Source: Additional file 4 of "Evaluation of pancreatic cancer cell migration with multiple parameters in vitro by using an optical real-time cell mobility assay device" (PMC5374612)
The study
The authors set up the TAXIScan device, in which cells are filmed from below through glass in a shallow horizontal channel, for human pancreatic cancer cell lines, and use it to test how the cells behave when exposed to lysophosphatidic acid (LPA), a lipid mediator.

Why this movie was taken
It compares a range of LPA doses in one cell line, BxPC3, on collagen I-coated coverslips. Six panels, labelled by LPA concentration: top row 0, 1 nM, 10 nM; bottom row 100 nM, 1 µM, 10 µM. No fluorescent marker is used. Cells start lined up at one edge of the channel (the lower line in each panel); after the first images, 1 µL of LPA solution is injected on the opposite side, to form a gradient across the channel. Channel depth about 10 µm, 37 °C. Images every 5 min for 4 h; no clock is printed. Scale bar (top right) 100 µm.

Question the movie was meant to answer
Does the behaviour of BxPC3 cells (how many leave the starting edge, their direction, speed and shape) depend on LPA concentration, and if so, how?

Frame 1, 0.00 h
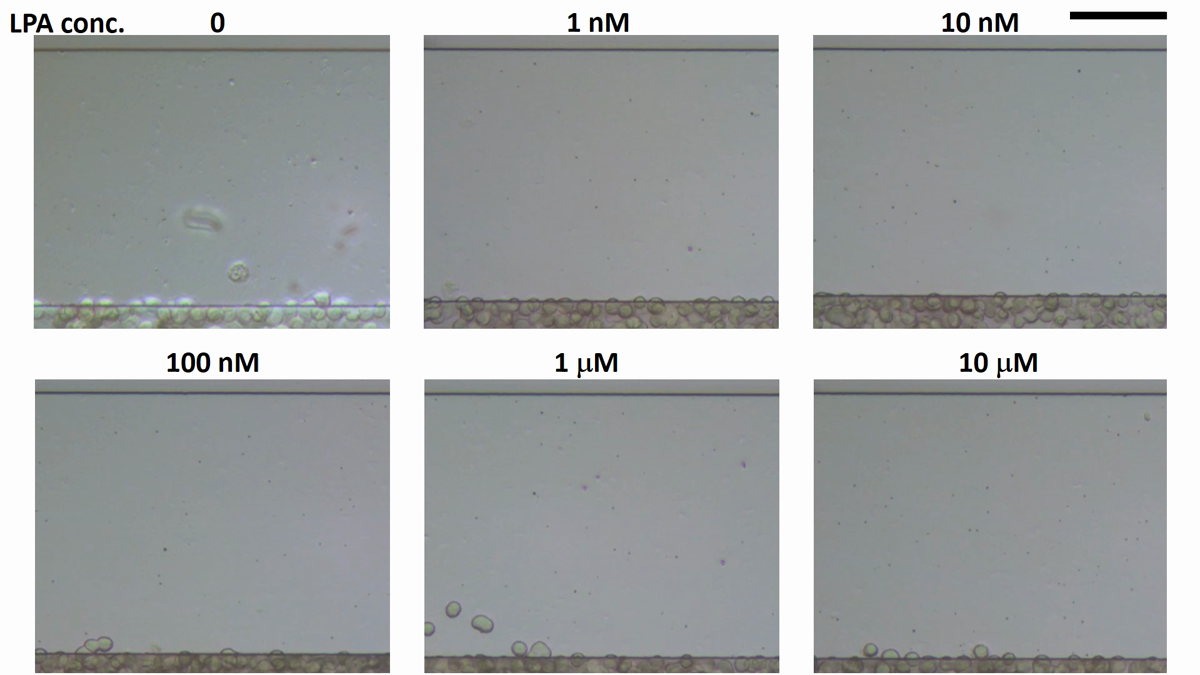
BxPC3 cells are epithelial-type pancreatic carcinoma cells, and here they face a collagen I-coated gap roughly 250 µm wide. To cross it, a cell must grip collagen, chiefly through β1 integrins, push out an actin-rich front and pull its rear along by myosin contraction. In other cells, LPA acts on G protein-coupled receptors: Gi signalling promotes Rac-driven protrusion and directional sensing, while G12/13 signalling activates RhoA and contractility. Which receptors act here cannot be seen. LPA injected at the far side should diffuse toward the cells, so the experiment asks how dose affects recruitment from the edge, direction, speed and shape. A steered response should send cells up the gradient; general stimulation of motility should raise movement without that bias.

For now the cells are unpolarized. They are packed along the starting edge as smooth, round bodies about 15 µm across, with no clear lamellipodia or tails, as expected of freshly loaded, barely spread cells. The few already in the channel, most numerous at 1 µM, with a granular one at 0, are also mostly round. They were probably carried in during loading, since LPA has not yet been added, so this uneven start must be discounted when doses are compared.

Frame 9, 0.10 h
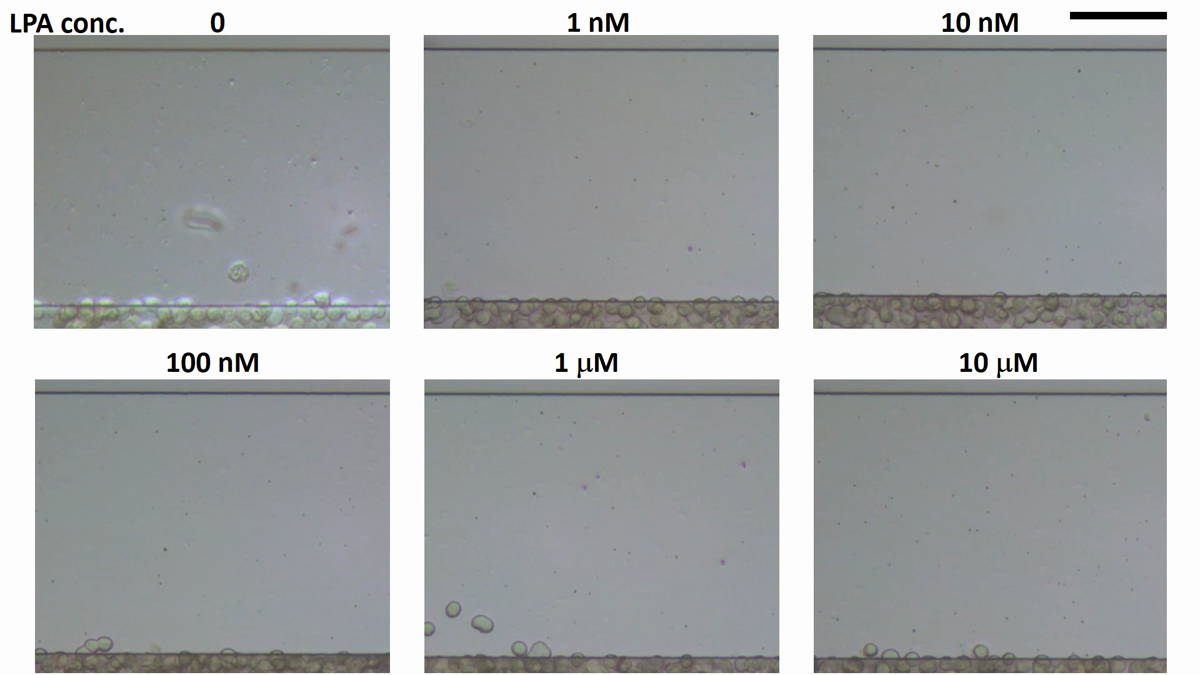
The BxPC3 cells have not visibly responded at any dose. Those along the edge stay rounded, with no new protrusions, and the stray cells at 0 and 1 µM and those just beyond the edge at 100 nM and 10 µM keep their positions and outlines. With images 5 min apart, and nothing changing in six channels at once, this is most likely still the first exposure, so it serves as a baseline rather than evidence that LPA is ineffective.

The frames do not show whether LPA has been injected yet. Even if it has, a small lipid would probably need minutes to diffuse across the gap, longer if bound to a carrier protein. In other cells, receptor signalling follows within seconds to minutes, but freshly loaded epithelial cells typically take longer to build integrin adhesions and spread. Because a repeated image cannot show motion, the stray cells' fixed positions say nothing yet about whether fluid flow is carrying them.

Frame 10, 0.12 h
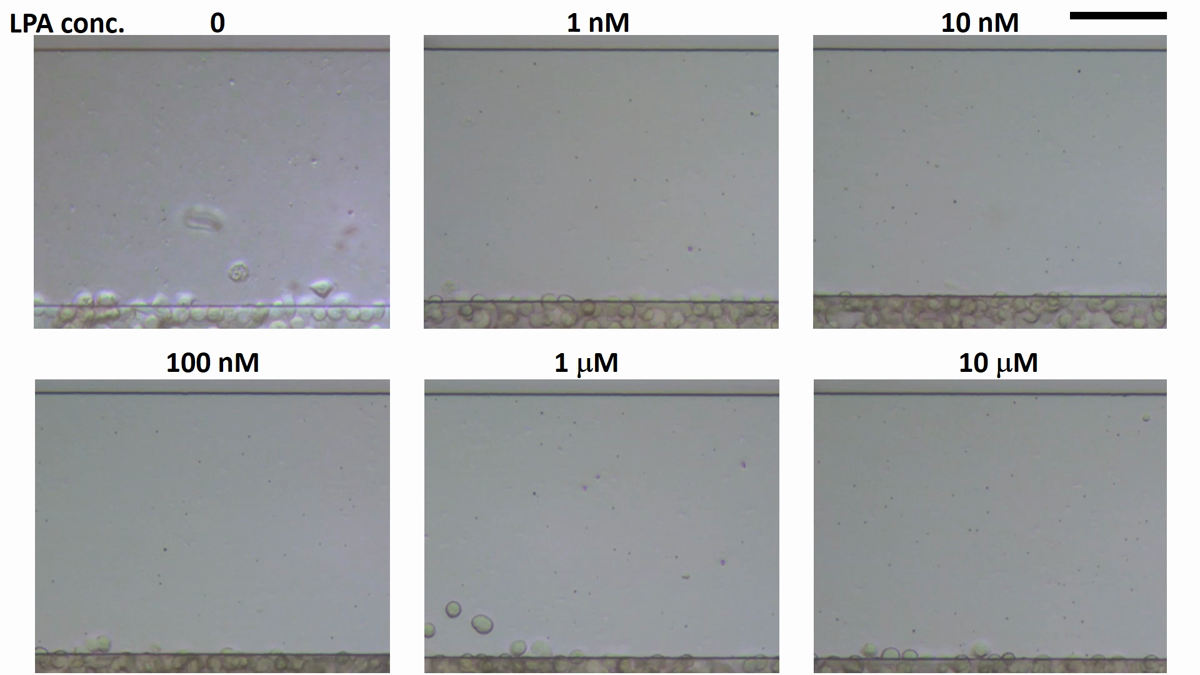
BxPC3 cells begin to settle onto the collagen at every dose, which is the first step toward crawling. At 100 nM, the two round cells beyond the edge become a low, broad mound; at 1 and 10 µM, some of the cells lying against the edge lose their sharp round outline and flatten; at 1 and 10 nM, thin pale rims start to project past the line. This probably reflects integrin adhesion and the first actin-driven spreading on collagen. Without LPA, several cells bulge further into the channel, and one has moved about 10 µm beyond the line with a broad front and a tapered rear pointing back at the crowd, which could be early polarization.

Since the LPA-free cells do the same, none of this needs LPA. The packed cells behind the edge also rearrange, so a push from settling or from the injection may contribute, and squeezing into a channel only about 10 µm deep would also change cell shape. The granular cell at 0 and the separate round cells further out at 1 µM stay in place, which gives little sign of bulk flow across the channel. Only sustained advance will establish crawling, and no dose-related response is visible yet.

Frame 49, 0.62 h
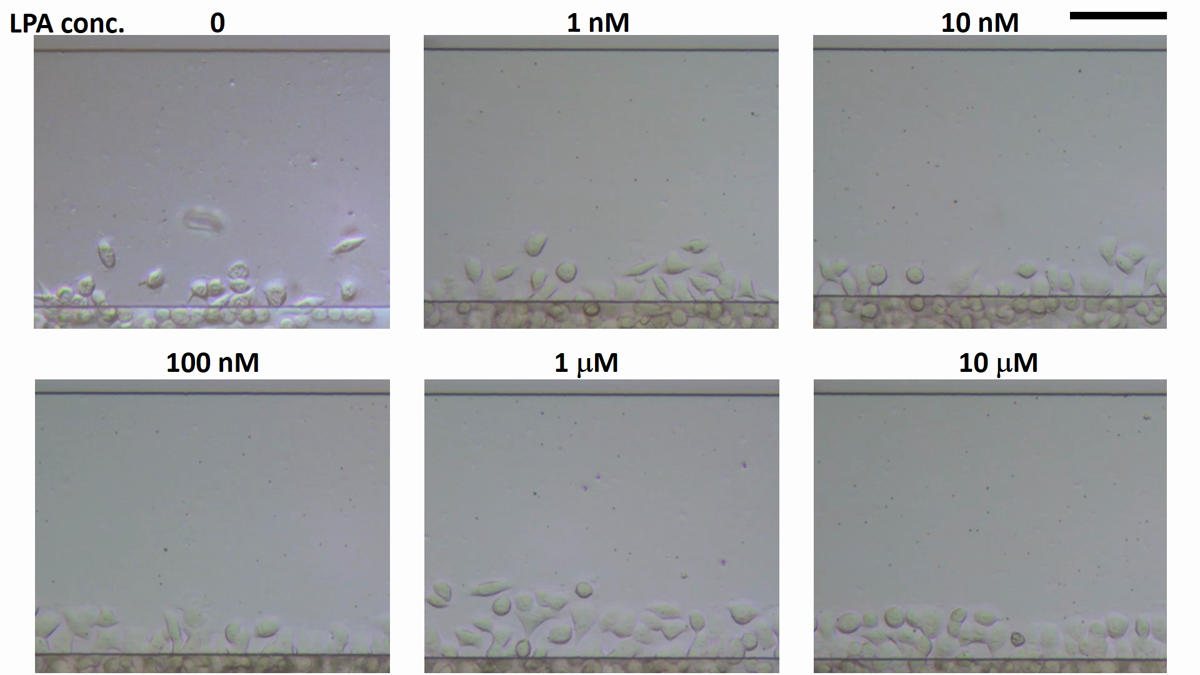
BxPC3 cells have begun crawling out at every dose, including zero, so LPA is not needed to start them. Exits become widespread from about 0.28 h, a delay that fits the time needed to build integrin adhesions to collagen. Many rounded cells have become teardrop, triangular or spindle-shaped, probably through Rac-driven protrusion at the front while the rear still adheres. Without LPA, the cell that left first advances roughly 45 µm, then stretches sideways. Its sustained, shape-changing travel supports crawling over the passive push I considered earlier. The granular cell stays put, so it may be damaged or poorly motile.

Outward movement here could simply reflect crowding behind and free collagen ahead, and does not yet show chemotaxis. More cells are out at 1 and 10 µM, but 1 µM had a head start from stray cells. At 10 µM many remain rounded, side by side near the edge, possibly from stronger RhoA contractility or cell–cell contact. Any dose effect remains tentative.

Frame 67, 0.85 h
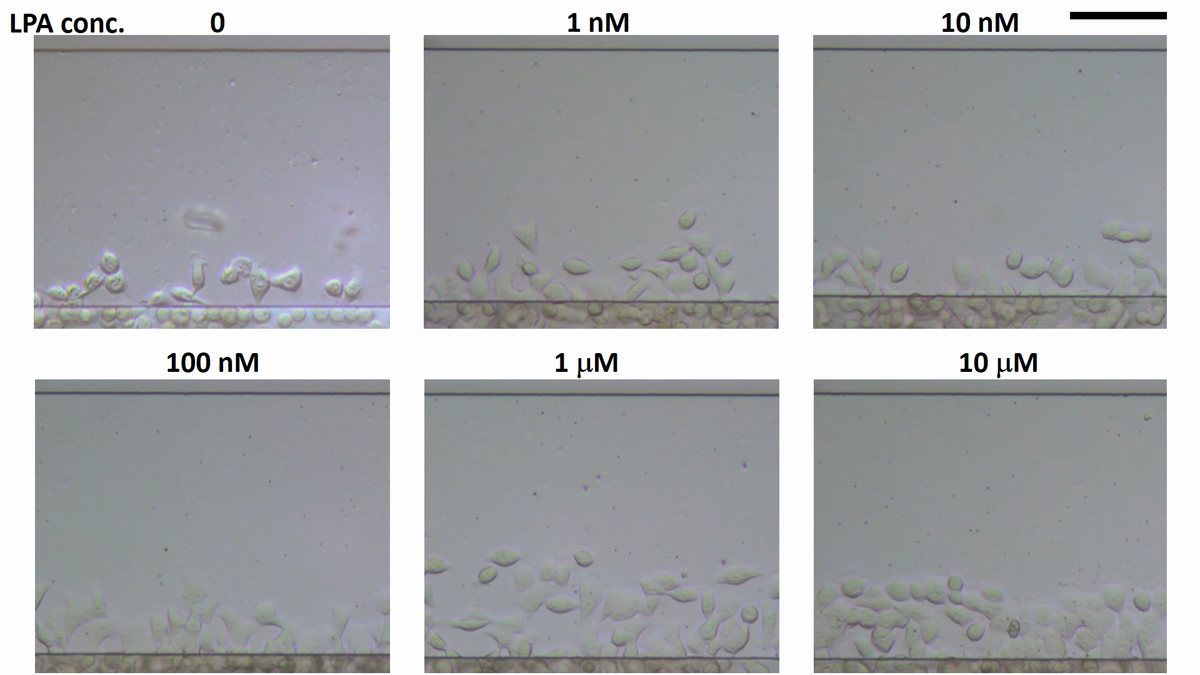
BxPC3 cells with and without LPA are starting to differ in how persistently they advance. At zero LPA, the leading spindle cell rounds up and travels about 45 µm back toward the edge, so its early advance did not last. It crawls both ways, probably because its front collapsed and a new one formed elsewhere. Others nearby still extend broad fronts on narrow stalks, so they can protrude, but the group gains little ground.

With LPA, the foremost cells move outward at every dose: roughly 25–30 µm at 1 nM, 1 µM and 10 µM, and about 20 µm at 10 nM, or up to 2 µm/min. At 100 nM, cells are flatter and more spread, yet the leader still gains about 25 µm, so spreading has not slowed it. Recruitment looks strongest at 10 µM, where new cells fill in behind a compact row of rounded leaders. LPA may be stabilizing outward-facing fronts through Gi–Rac signalling, but one reversing control cell cannot establish chemotaxis, and pressure from behind could help drive the 10 µM band.

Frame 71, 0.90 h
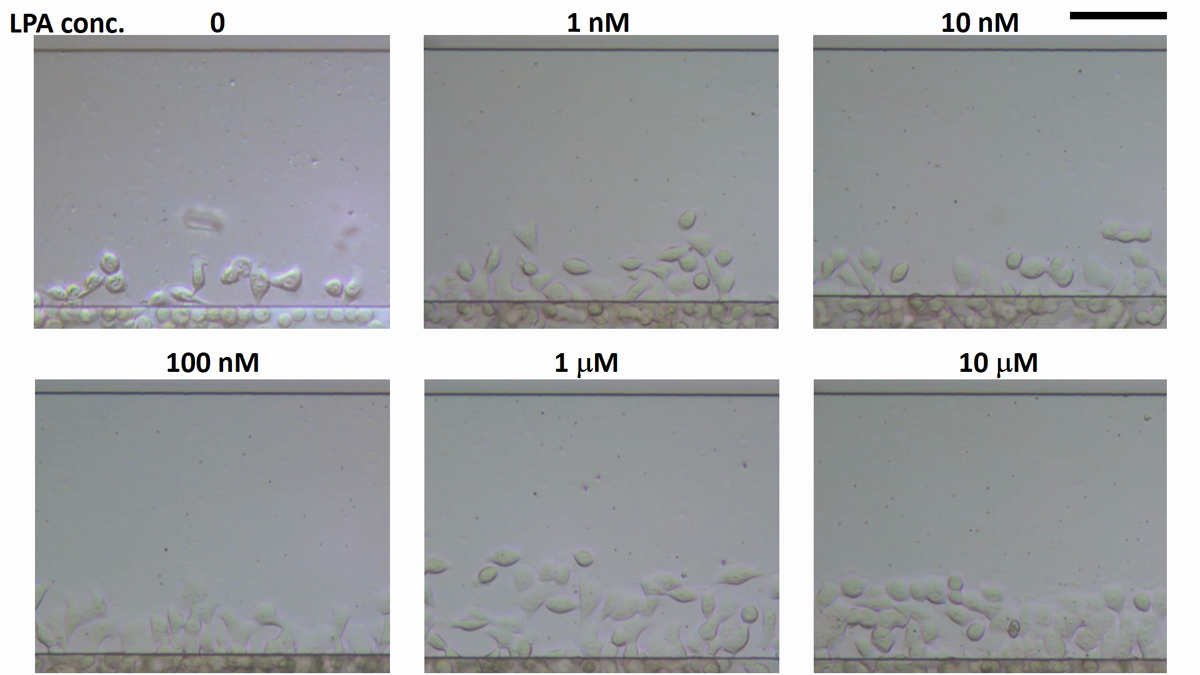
The BxPC3 cells show no visible change at any dose. The foremost cells at 1 nM, 10 nM, 1 µM and 10 µM, the flattened cells at 100 nM and the stalked cells without LPA all keep the same positions and outlines.

This is probably not a real pause. At the roughly 2 µm/min seen just before, the leaders would have moved about 6 µm in these 3 minutes, enough to notice, and cells in six separate channels are unlikely to stop together. With exposures 5 min apart, the movie is most likely still showing the same image. The interval therefore neither supports nor weakens the idea that LPA makes outward crawling more persistent, and it says nothing about whether the control cells will turn outward again.

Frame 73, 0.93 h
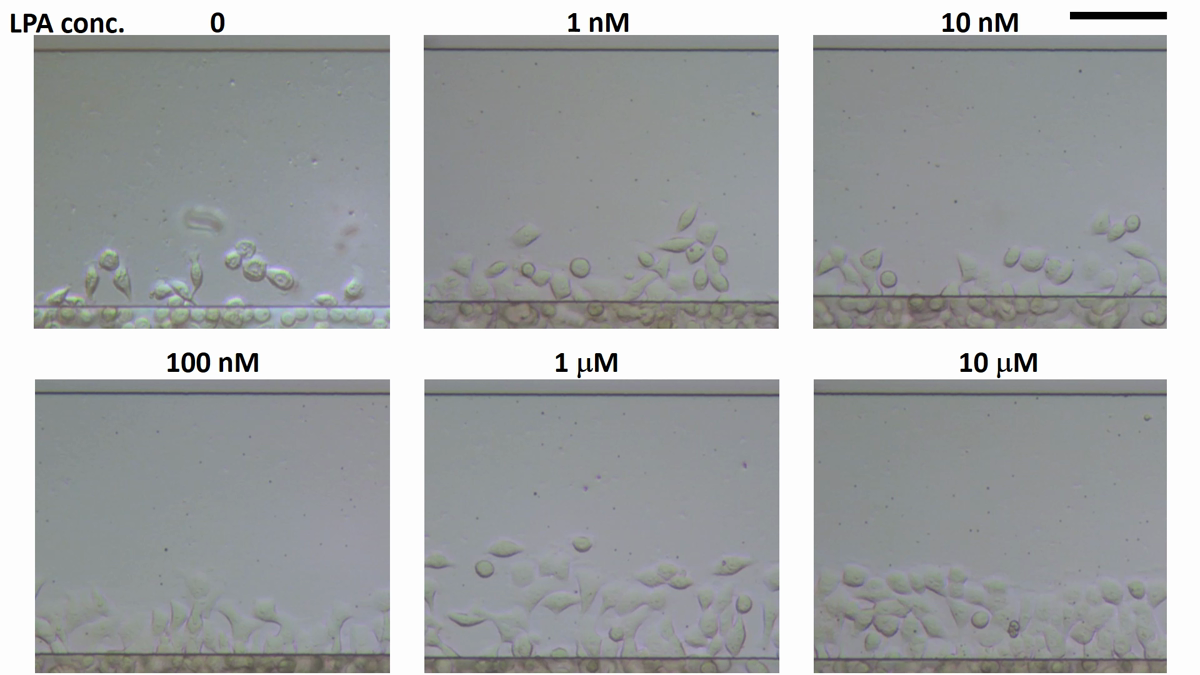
BxPC3 cells resume crawling at every dose, which supports reading the last interval as a repeated exposure rather than a pause. The striking change is without LPA: a teardrop cell still anchored near the edge pulls in its tail, rounds up and ends about 15 µm further out. This looks like rear release, probably myosin contraction breaking the last integrin grips on collagen. Its touching neighbours move out with it, among them the granular cell, which had stayed put from the start and now shifts almost 20 µm, so it is probably being hauled along by its contacts rather than crawling. Two clustered cells nearby become spindles with their tails toward the edge, yet another control cell slips back toward it.

With LPA, leaders gain roughly 5–15 µm at 10 nM, 100 nM, 1 µM and 10 µM, the 10 µM cells as a band and the 100 nM cells while staying flat. At 1 nM they mostly change shape.

Since control cells can keep pace over one step, LPA's proposed effect on persistence is weaker than I suggested. The clearer difference is how many cells are out at 1 and 10 µM, with the head start at 1 µM still unresolved.

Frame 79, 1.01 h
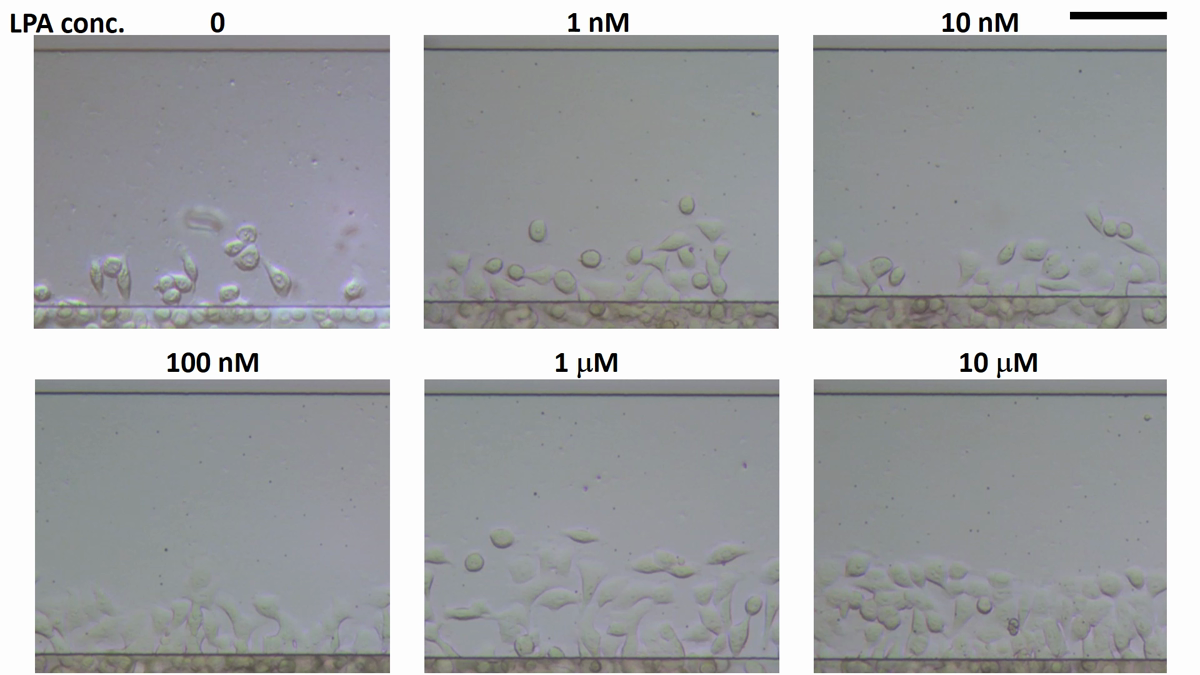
BxPC3 cells take another crawling step at every dose, and again the LPA-free group spends it rearranging rather than gaining ground. The control cluster, with the granular cell at its head, moves about 10–15 µm outward while its former neighbour stays behind, joined by a thin strand. This is probably a stretched cell–cell contact or a retraction fibre, so the cells pull on each other as well as on collagen. Nearby, a clump near the edge rounds up, one new cell comes out and another low cell is no longer visible beyond the line.

With LPA, leaders at 1 nM and 1 µM and parts of the 10 µM band gain roughly 5–12 µm. Spindles become rounder at 1 nM, yet at 1 µM a round leader elongates sideways. Shape therefore probably reflects cycles of adhesion and contraction, and my link between rounding and stronger RhoA at 10 µM looks weaker. The 10 nM leaders mainly rearrange, while the 100 nM leader stays flat and gains about 8 µm. Recruitment still separates 1 and 10 µM best, but speed does not yet rise smoothly with dose.

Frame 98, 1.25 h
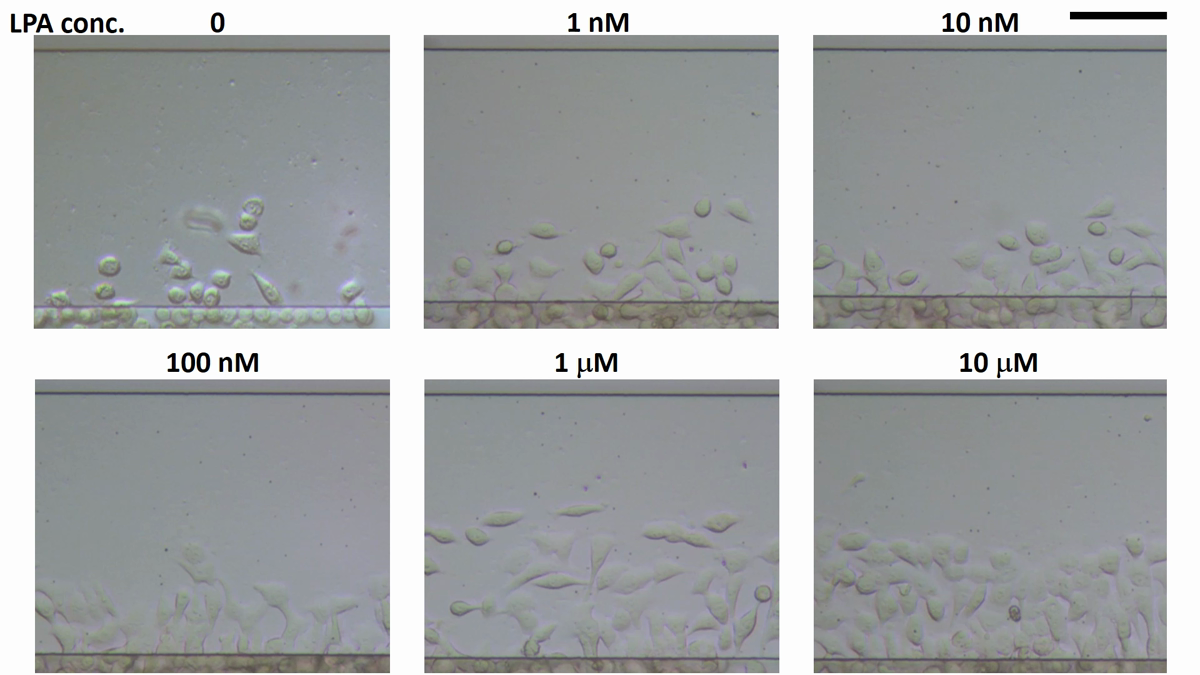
BxPC3 cells at 1 and 10 µM now advance as whole populations. Leaders at 1 µM and the 10 µM band both gain about 20–33 µm, close to 2 µm/min. Many 1 µM leaders lie as spindles parallel to the front yet move outward, so they probably protrude from their long sides. At 10 µM, rounded cells flatten into a more continuous sheet, further weakening my idea that strong RhoA contractility keeps them round.

Without LPA, the leading cluster also moves about 15–25 µm and its strand to the lagging spindle is no longer visible, suggesting that tension parted the link. The outermost member is still the granular cell, kept in contact with a smaller motile partner, so the furthest control position is probably one a cell was dragged to. Other control cells regroup near the edge, and one slips back. The farthest cells at 1 nM gain almost nothing and at 10 nM about 10 µm, while a flat 100 nM leader advances about 25 µm.

High LPA therefore seems to change how many cells advance together more than top speed. Crowding remains an alternative to chemotaxis.

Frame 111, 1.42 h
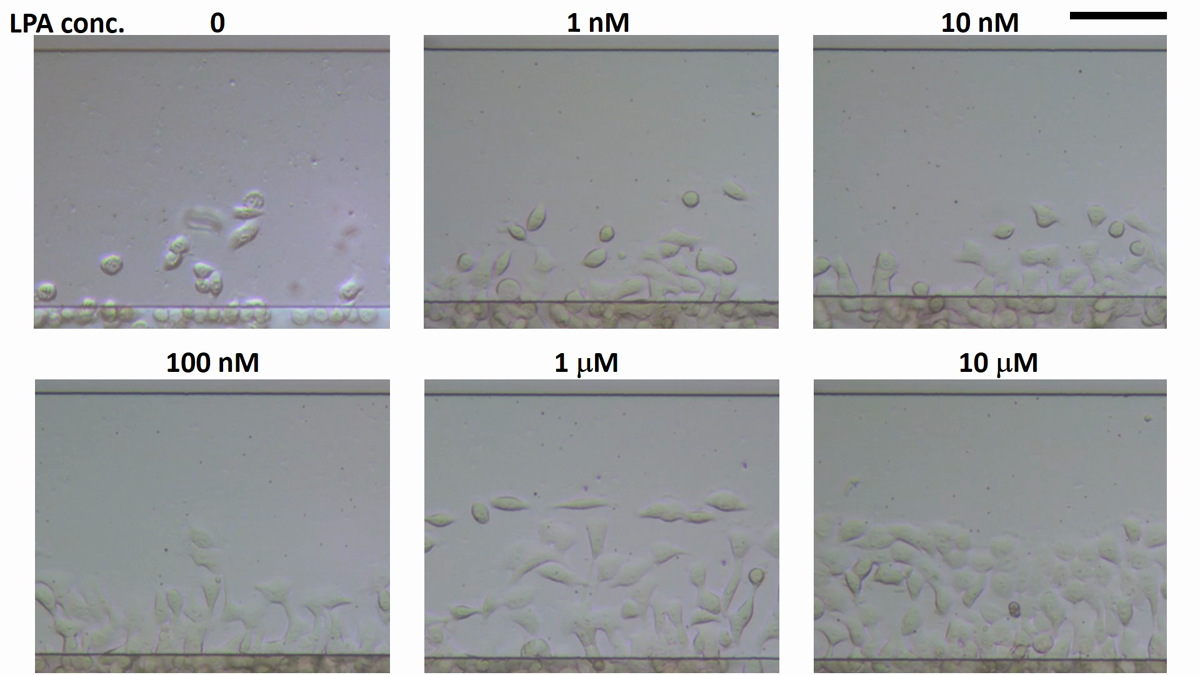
BxPC3 cells without LPA keep turning back or clumping, while LPA-treated populations mostly continue outward. The control spindle once tethered to the leading cluster rounds up and merges back into the edge, and another cell near the edge also retreats. Losing the tether may have let its rear adhesions and contractility win, but a spontaneous polarity switch would look the same. The leading control cells still gain about 10 µm, and separate round cells gather into a compact clump, probably through cell–cell adhesion.

At 1 µM, several leaders gain about 15–25 µm, while others gain less; the front row evens out and draws ahead of looser followers. At 10 µM, the band advances about 15 µm with cells filled in behind. The 1 µM row's progress over open collagen, with few neighbours pressing behind, makes crowding a weaker explanation there, though it does not prove gradient sensing.

Individual leaders at 1 nM and 100 nM gain about 20 µm, whereas the farthest 10 nM cells gain little, so top speed still does not track dose.

